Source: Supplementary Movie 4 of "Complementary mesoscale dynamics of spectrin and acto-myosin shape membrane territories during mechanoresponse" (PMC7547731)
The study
The authors ask how βII-spectrin, a protein of the membrane skeleton, reorganises under the plasma membrane of mouse embryonic fibroblasts when cell mechanics change, and how this relates to actin and myosin.

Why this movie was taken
It covers two drug and washout experiments, filmed live by TIRF microscopy (signal near the basal membrane). Latrunculin A blocks actin polymerisation; blebbistatin inhibits myosin II. The opening frame shows GFP-βII-spectrin with RFP-actin (the latrunculin A pairing); the closing frame, labelled WASHOUT, shows GFP-βII-spectrin with RFP-myosin light chain, MLC (the blebbistatin pairing). Top: single channels in inverted grey (dark = signal), spectrin left, actin or MLC right. Bottom left: merge, spectrin green, actin or MLC magenta, overlap white. Bottom right: enlargements of the boxed area. Scale bar 20 µm. Printed clock in seconds: 0 in the first frame, 1205 in the last; it probably restarts between experiments. Frame interval not stated.

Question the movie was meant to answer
How are βII-spectrin and actin or myosin distributed, and how do they move relative to each other, during each drug treatment and after washout?

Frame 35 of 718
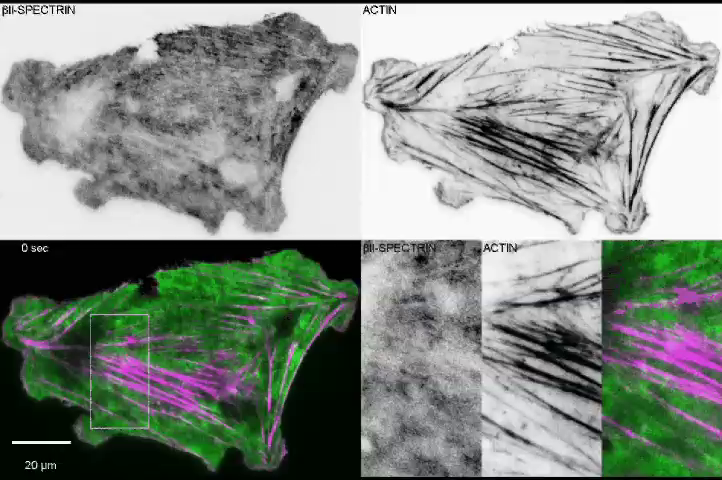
This fibroblast supports its basal membrane with two actin-based systems. Spectrin tetramers, built from αII and βII subunits, are known to crosslink short actin filaments into a flexible meshwork tied to the membrane through adaptors such as ankyrin. Stress fibres are thicker bundles of actin that myosin II puts under tension, usually anchored to the substrate at focal adhesions. Latrunculin A sequesters actin monomers, so filaments that turn over are not replaced. It therefore tests whether spectrin's arrangement depends on the actin cables, and what the meshwork does when they are lost.

At 0 s the cell is well spread and both systems are intact. Actin cables converge on the cell's corners, run along its inwardly curved flank and cross the centre as a dense parallel array, an arrangement that suggests a contractile cell pulling on its attachments. βII-spectrin instead forms a mottled sheet across the cortex and into the rounded edge lobes. It thins into pale streaks along some central cables, but its signal on cables is only about 7% lower than beside them, so the two are partly rather than strictly separated, even though the merge looks nearly exclusive. Larger spectrin-poor patches may be genuine gaps or membrane lifted out of the TIRF field. A single frame cannot show whether the cables exclude spectrin; their loss would test that.

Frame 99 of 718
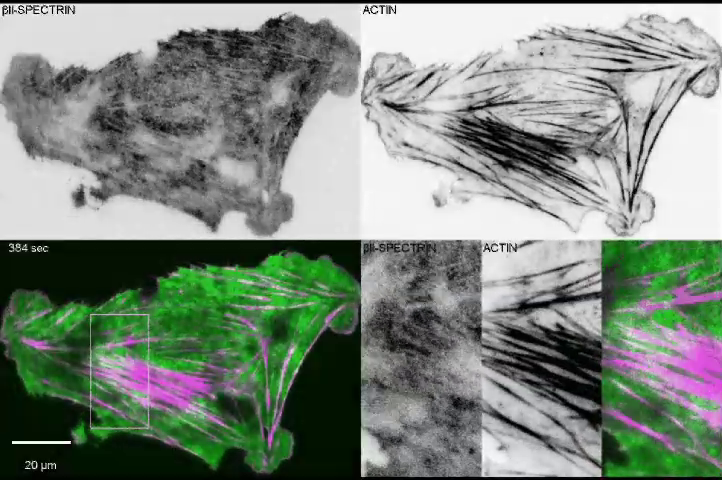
The stress-fibre system holds over these 384 s, while the cell edge and spectrin sheet remodel around it. Cables still converge on the same corners, and the central array looks, if anything, more compact. That is not the loss expected under effective latrunculin; with no drug label on the frame, this is probably baseline or before the drug takes hold.

The edge is active in both directions. The rounded lobe on the lower flank withdraws, most of it by about 190 s, leaving a small spectrin- and actin-containing tip almost cut off from the body; the tip probably stayed stuck to the substrate. Meanwhile the left and right corner lobes strengthen an actin-rich rim, by roughly 40%, as protruding lamellipodia would.

βII-spectrin becomes patchier and more streaked along the cable direction. The upper-right spectrin-poor patch partly fills and blurs, while the lower one persists, so these voids are not all fixed. Spectrin signal also rises by about 17% over the central array while its cables stand, so intact cables do not simply keep it out, though changes in membrane height could contribute.

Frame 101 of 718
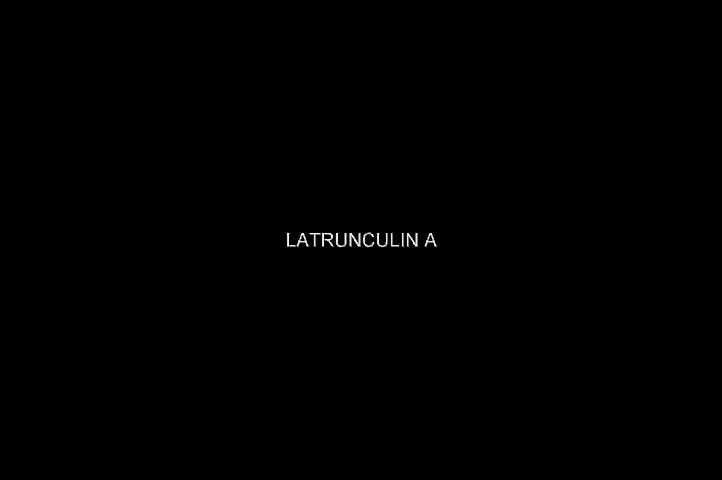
The cell is out of view behind a title card announcing latrunculin A, so this interval shows no biological change. The card does support the earlier reading that the first 384 s were untreated baseline. The lobe's retraction and the spectrin sheet's patchy remodelling were therefore probably the fibroblast's own behaviour, and similar changes after the card cannot be credited to the drug on their own.

The cell presumably meets the drug with its cables intact and spectrin spread in patches among and over them. In other cells, latrunculin depletes fast-turnover actin first, while bundled stress fibres last longer and may break or contract under remaining myosin tension. The short filaments at spectrin junctions are capped and stabilised in erythrocytes; if the same holds here, the meshwork could outlast the cables. Spectrin brightening in vacated cable tracks would suggest that the cables had excluded it, whereas spectrin collapsing along with actin would suggest that it depends on them.

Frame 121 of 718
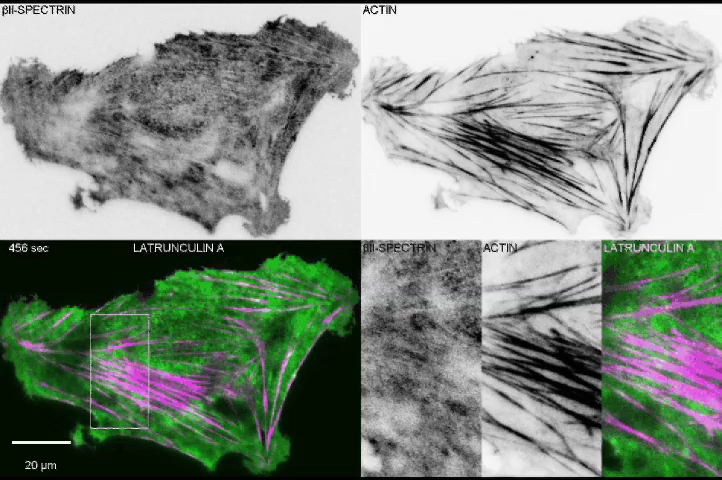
Latrunculin A has already stripped actin from the cell's protrusive edge, while the stress fibres are still standing. The clock has run on from baseline to 456 s, so drug exposure is probably no more than about 72 s. In that time the dark actin rims of the left, right and lower-right lobes largely vanish, losing about 55–70% of their signal, and the lobe margins turn ragged. The central cable array dims by only about 6%. This order fits known turnover: lamellipodial actin is continually rebuilt from monomers and fails as soon as they are sequestered, whereas bundled, crosslinked cables exchange subunits slowly. The same rims had strengthened during baseline, so their sudden loss is unlikely to be ordinary remodelling.

Cables still converge on the same corners, and continued anchorage, probably with myosin tension, would explain why the cell stays spread. βII-spectrin has not collapsed with the edge actin: it stays in the lobes as a mottled, streaked sheet, and the void beside its lower right end persists. Spectrin in the lobes therefore does not need rim actin over this minute; its dependence on the cables is still untested.

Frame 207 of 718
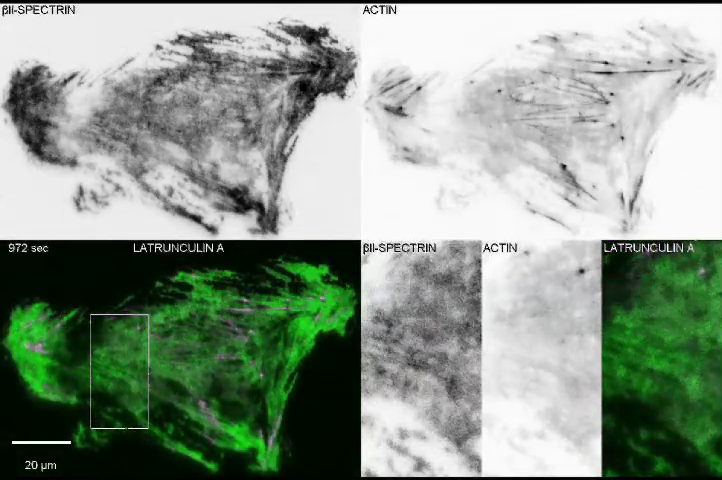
Latrunculin A now dismantles the stress fibres, while the spectrin meshwork largely survives them. Cables thin slightly by 540 s, then by 624 s the lower array has lost much of its reach toward the left corner. The remaining bundles draw into a V whose apex moves inward and leaves the boxed region by 792 s. This takes minutes, so it suggests myosin-driven contraction of weakened, poorly anchored bundles alongside disassembly, rather than instant elastic recoil. Fine remnants and compact actin foci persist at 972 s; the diffuse actin signal probably includes monomers and short filaments.

βII-spectrin becomes an even mottled sheet over the former central array. Between about 576 and 670 s its signal in the old cable tracks rises slightly, by about 6%, while the cortex between them dims by about 10%, so the pale streaks vanish through both changes. That is weak support for cable exclusion, and membrane height could contribute. The larger redistribution is outward: spectrin in the left corner lobe rises by nearly half, while the neck to that lobe and the lower flank empty and the upper margin becomes fringed. The cell keeps its overall span, so stuck edges probably hold while unsupported cortex retracts or lifts.

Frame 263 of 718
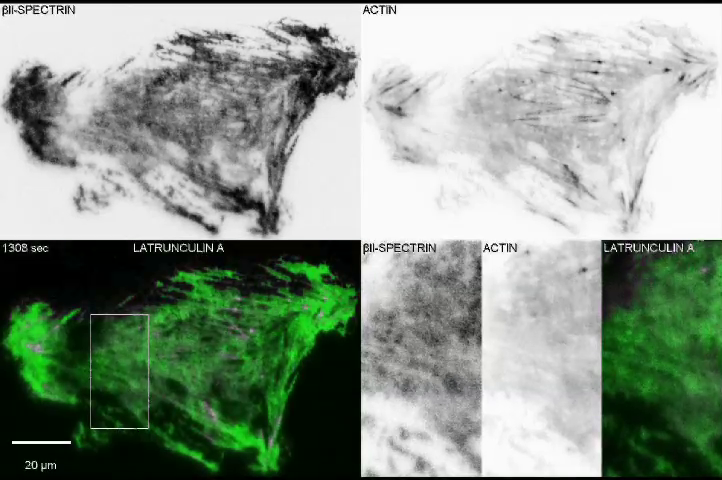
Actin breakdown slows, and the cell settles into a nearly static state held mainly by its remaining attachments and membrane skeleton. The clearest event is the severing of the last long bundle running into the right-hand corner. It already has a thin waist, and between 1068 and 1092 s the waist parts. The outer piece keeps its corner end while its cut end draws back toward the corner, shortening from about 16 to 8.5 µm by 1140 s and to about 7 µm by 1210 s, with a dense knot of actin at the retracting tip. Breakage at a weakened point, rather than loss of the corner anchorage, explains this; the knot suggests that the cut piece contracts as well as depolymerises. The inner piece remains as a tapered rod, and the looped central bundles keep thinning toward a compact focus.

The βII-spectrin sheet neither tears nor is dragged along, which supports only loose coupling to the cable. A spectrin streak lining the outer piece does persist past the break, then fades by about 1260 s, so the local pattern follows the bundle slowly. Elsewhere spectrin stays mottled and dense in the corner lobes, and the outline holds, so most retraction had finished by 972 s.

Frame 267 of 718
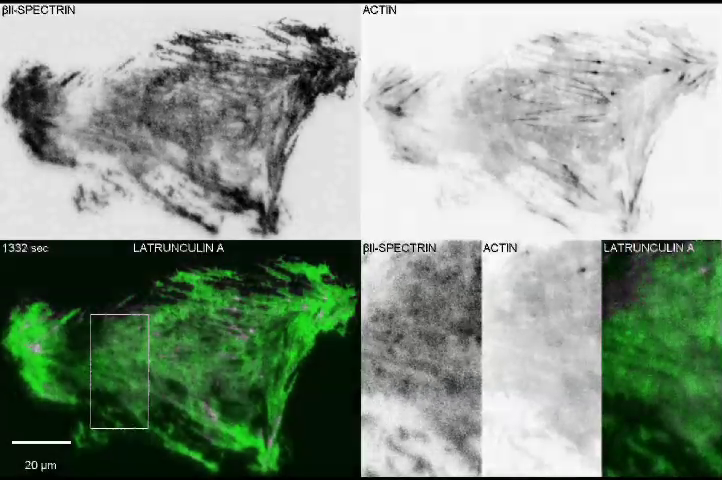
The cell does not visibly change over these 24 s (1308 to 1332 s), so it remains in the drug-treated steady state. The short actin rods still converge on the same central focus and the corner remnants hold their positions. What actin is left is therefore neither shortening nor being pulled inward at a rate this interval can reveal. These pieces are probably stabilised by crosslinkers or residual attachments, with too little continuous cable left for myosin to transmit tension across the cell.

βII-spectrin likewise keeps its mottled central sheet, dense corner lobes and fringed upper margin. Small differences in its texture within the boxed cortex are no larger than frame-to-frame noise, so they are not evidence of meshwork flow. A stable pattern could still hide exchange of individual spectrin molecules. Washout would be the informative next step, showing whether regrowing cables push spectrin out of their tracks again.

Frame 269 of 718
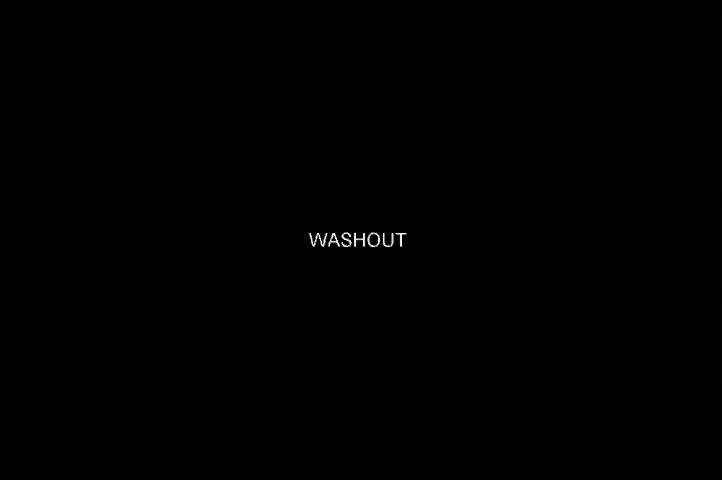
The cell is hidden behind a title card announcing washout, so no biological change can be read here. The card does fix the starting state for recovery: at 1332 s, long cables are gone, short actin rods and foci remain, and βII-spectrin covers the former central array and packs the corner lobes.

Latrunculin binds monomers reversibly, so removing it should release a large pool of polymerisable actin. In other cells, filaments usually return within minutes, often first at the edge or as foci and loose networks, while aligned, tensed stress fibres take longer because they need myosin and adhesions to organise them. The surviving corners and central focus are probable sites for regrowth. If new cables open pale tracks in the spectrin sheet, exclusion would gain support over the alternative that cortex merely settled into the TIRF field. If spectrin stays put as actin returns, polymerisation alone is probably not enough to displace it.

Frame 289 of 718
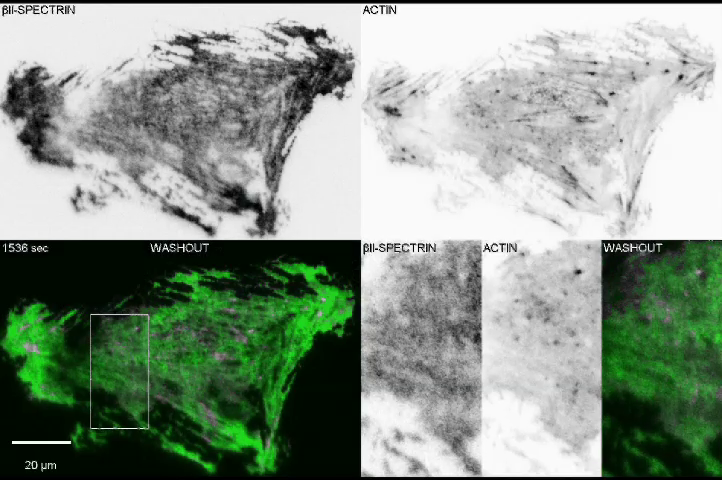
The fibroblast is probably beginning to rebuild actin, but has not yet restored its stress-fibre system, at most about 200 s after the last drug-treated view (1332 s). Actin now appears as many small puncta across the central and boxed cortex, including a granular cluster among the short rods, while no long cables yet cross the cell. Some puncta may be nucleation sites or small actin patches assembling as released monomers become available, though others could be leftover foci. Short bundles also fan through the left lobe and fine strands reach the lower right corner, suggesting that surviving attachments still organise actin.

βII-spectrin still covers the former central array, with no broad pale tracks reopened. Punctate actin is therefore compatible with an intact spectrin sheet, so any exclusion probably requires bundled, aligned cables. The corner lobes remain spectrin-rich, and the upper margin and lower flank are still fragmented into spectrin streaks, so the cell has not yet re-spread its basal cortex there.

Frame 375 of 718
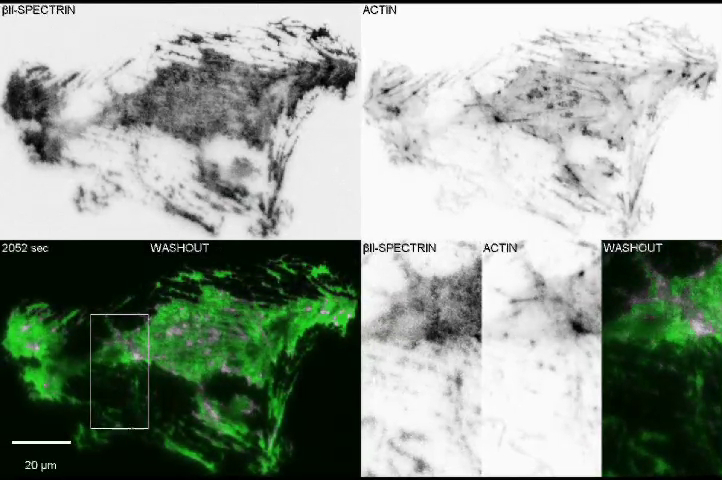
Latrunculin washout triggers a burst of focal actin assembly, then a contraction that compacts the cortex. By 1620 s the faint puncta have become discrete, rather evenly spaced foci across the boxed cortex and lower body, supporting the nucleation-site reading. They cluster by 1704 s, thin strands link them by about 1750 s, and their number falls by roughly a third by 1800 s. In other cells, latrunculin washout likewise grows asters from actin nodes, which connect and merge (PMC5070803). Here, fewer, larger nodes form and fade, leaving short fibres radiating from one node at 2052 s, while the granular cluster over the cell centre thickens into irregular, partly ring-like patches. Myosin probably pulls the foci together, since they gather as the network shrinks, but no myosin marker confirms it.

βII-spectrin stays continuous, without marked enrichment, among the early foci, then condenses into ridges and a central sheet about 12–15% brighter. Its lower border withdraws mostly between 1704 and 1872 s, leaving streaks that are probably adherent remnants; lifting out of the TIRF field could contribute. Spectrin was not dragged when the last long bundle broke but now moves with the contracting cortex, suggesting that a connected actin network couples to it better than isolated bundles. Long stress fibres and broad cable tracks have not returned.

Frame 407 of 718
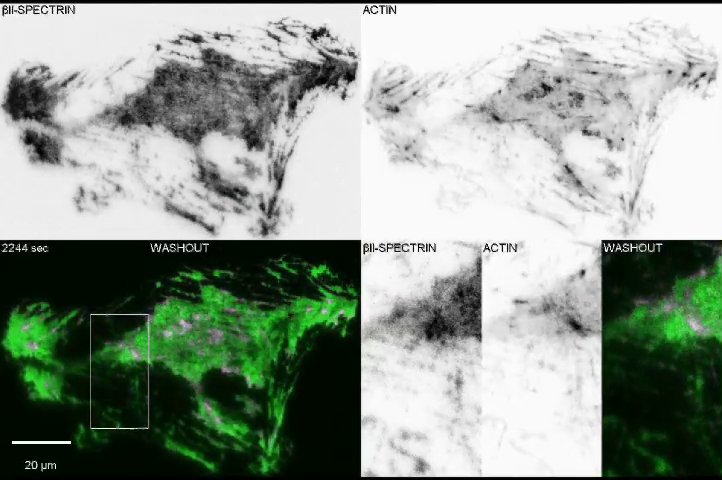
The fibroblast's connected cortex keeps contracting, now more slowly, and actin regrowth still has not produced stress fibres spanning the cell. In the boxed region, the strand rising from the actin node fades and is largely gone by about 2184 s, and the node itself weakens, leaving a short rod. βII-spectrin withdraws over the same interval, its upper margin there receding into a narrower, denser wedge. The strand probably lost an anchorage or disassembled, and the cortex it held out then pulled in, with spectrin following.

The lower void also widens as the cortex around it thins, while the peripheral spectrin streaks and corner remnants barely move. That contrast fits adherent remnants resisting inward tension, though lifting from the TIRF field remains possible. Centrally, actin stays gathered in irregular clusters, some ring-like, within a continuous spectrin sheet. Polymerisation alone therefore still does not reopen cable tracks; the aligned bundles needed to test exclusion remain absent.

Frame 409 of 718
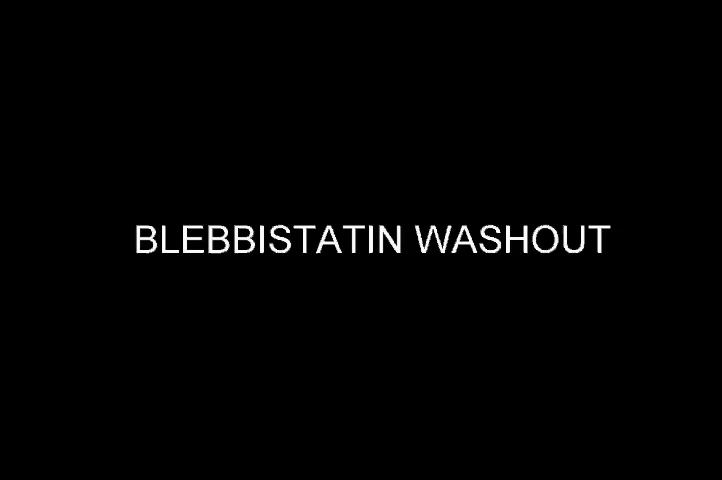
The card hides the cells, so no biological change can be read here. It closes the latrunculin recovery with the first fibroblast still contracted at 2244 s and its long stress fibres not rebuilt, so whether regrowing cables would push βII-spectrin out of their tracks stays unanswered.

The next experiment turns to force. The card reads "blebbistatin washout". The first experiment opened with a matching "latrunculin A washout" card and then ran through baseline, drug and washout, so this one probably also begins with an untreated cell. Blebbistatin is known to hold myosin II in a state that binds actin weakly, so filaments can still polymerise but tension falls and stress fibres usually loosen. Washout should let motors re-engage, though the blue light used to excite GFP can also photoinactivate the drug (PMC4886532). MLC reports where myosin is, not whether it pulls, so activity must be judged from aligned MLC arrays and cortical movement. Spectrin condensing or parting as those arrays form would support the guess that myosin drove the earlier contraction.

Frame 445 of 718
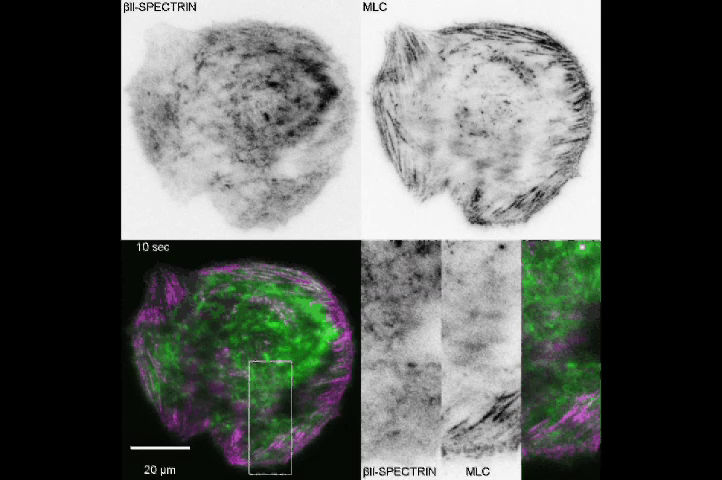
Myosin II in this second fibroblast is built into aligned contractile-type arrays. MLC forms beaded filaments along the curved upper and left margins and short bundles angled to the edge on the right and lower flanks, leaving the centre mostly with scattered puncta and a broken arc. Prolonged blebbistatin usually loosens such arrays, and no drug or washout label appears at 10 s, so this is probably baseline or very early exposure. MLC position alone cannot prove the motors are pulling.

βII-spectrin is arranged differently: a mottled central sheet, densest in a ridge just inside the right-hand myosin band and thin at the rim. The separation is a matter of zones rather than strict exclusion. The central MLC arc and the lower boxed bundles overlap spectrin, and across the whole cell the two signals are essentially uncorrelated (r about −0.03) rather than opposed. The layout resembles that of the cables in the first cell, but whether tension maintains it awaits movement in later frames.

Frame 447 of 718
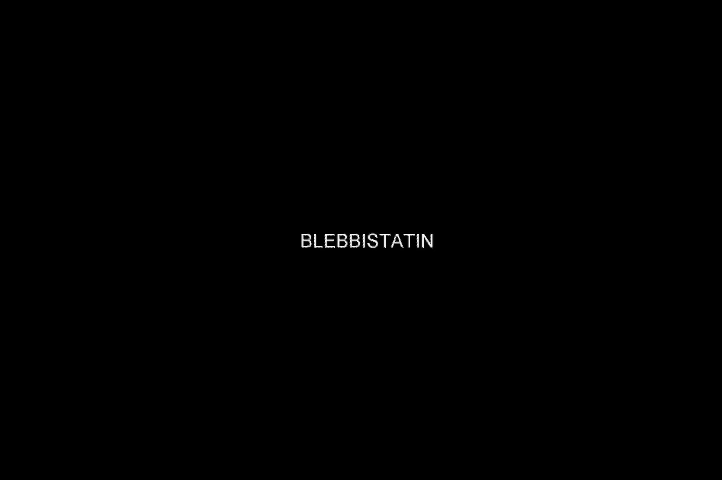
The second fibroblast is hidden behind a card announcing blebbistatin, so no biological change can be read here. The card supports reading the 0–10 s views as the untreated state: beaded MLC arrays along the margins, with βII-spectrin densest inside them, and no visible change between the two times. That baseline is only 10 s long, so the cell's own rate of remodelling is poorly known and slow early changes cannot safely be credited to the drug.

Blebbistatin should separate force from structure in a way latrunculin could not. Because it blocks the motor's power stroke rather than actin assembly, tension can fall before the bundles come apart; in other cells, MLC arrays then loosen over minutes. If spectrin evens out while the marginal arrays still stand, tension probably maintains the zoned layout. If it enters those zones only as bundles dissolve, physical exclusion is more likely. An unchanged spectrin pattern would argue that neither is needed in the short term.

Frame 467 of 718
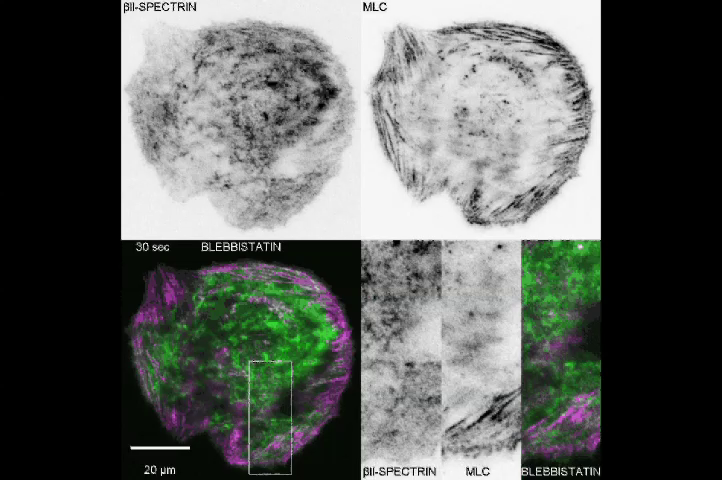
Myosin II inhibition has not yet visibly loosened this fibroblast's contractile arrays. The clock reads 30 s against 10 s in the untreated view, so if it runs on across the card, drug exposure is at most about 20 s. MLC still forms beaded bundles along the upper and left margins, short bundles angled to the right edge and dense bundles in the lower lobe. Blebbistatin must enter the cell and catch motors in the right step of their cycle, and crosslinkers can hold bundles together after force begins to fall, so standing arrays do not show that the motors are still pulling.

βII-spectrin also keeps its layout: densest just inside the right-hand myosin band, thin at the rim and sparse in the gap crossing the boxed cortex. It shows no spread into the marginal zones, and the edge notches between MLC-rich corners have not relaxed outward. Tension and physical exclusion therefore both remain possible explanations.

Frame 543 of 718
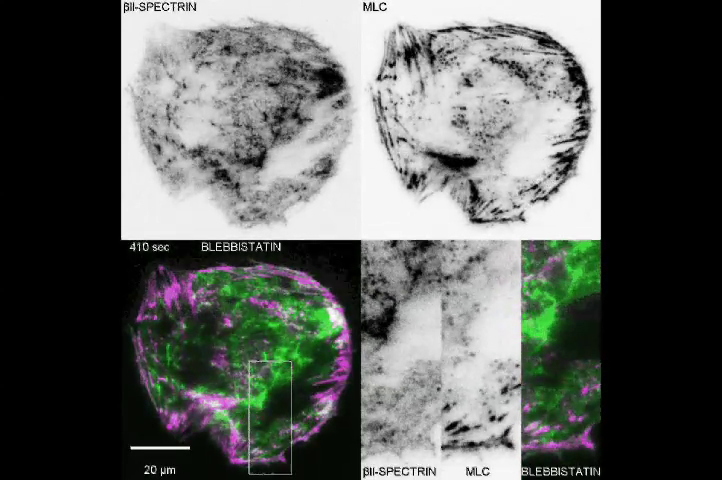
Blebbistatin is now breaking the myosin arrays into pieces, but the cortex condenses instead of evening out. The first response is slight: by 110 s the spectrin ridge inside the right-hand myosin band dims by about 13%, against 9% for the whole cell. The trend then reverses. Beaded bundles in the lower lobe separate into short, thick rods by 280 to 340 s, and by 410 s the faint central MLC stripes have given way to puncta. Detached myosin filaments probably cluster as tension across the bundles fails.

MLC also condenses beside the lower notch from about 210 s and forms a dense band above it by 410 s. βII-spectrin gathers there too, rising by about 80%, packs against the standing MLC band at the right margin and forms a ridge along the gap, while thinning on the left. The two signals, uncorrelated at 30 s, now partly coincide (r about 0.27). The gap loses its MLC stripes without refilling with spectrin, so removing myosin alone does not admit it; membrane lifting may contribute. Hours of blebbistatin disperse spectrin clusters in other fibroblasts (PMC11231315), so residual contraction is possible here, perhaps from incomplete inhibition or photoinactivation (PMC4886532), although slack bundles could collapse passively. The outline largely holds, while the lower lobe's edge pulls in between spiky corners.

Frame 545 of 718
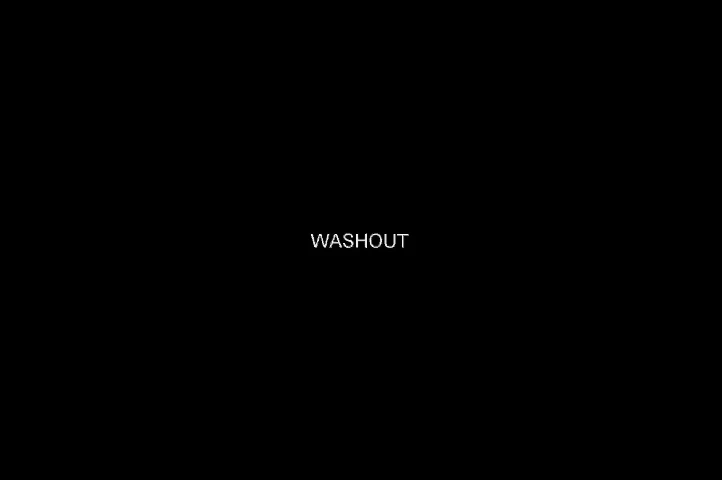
The washout card hides the second fibroblast, so no biological change can be read here. It fixes the starting state for recovery at 410 s: marginal MLC arrays still stand, but the lower lobe's bundles have broken into short rods, the centre holds mainly puncta, and a dense MLC mass sits above the lower notch. βII-spectrin is ridged along the empty gap and thin on the left.

Blebbistatin binds myosin reversibly, and the drug does not directly block actin assembly. Motors that regain activity could therefore pull on surviving filaments and adhesions without first rebuilding actin, so tension may return sooner than it did after latrunculin. If puncta and rods realign into bundles and spectrin withdraws from their paths, exclusion by tensed cables would gain support, the test the first cell never completed. If spectrin instead moves with gathering MLC, coupling through a connected cortex is more likely. Because the cortex was already condensing under the drug, continued contraction alone would not demonstrate recovery.

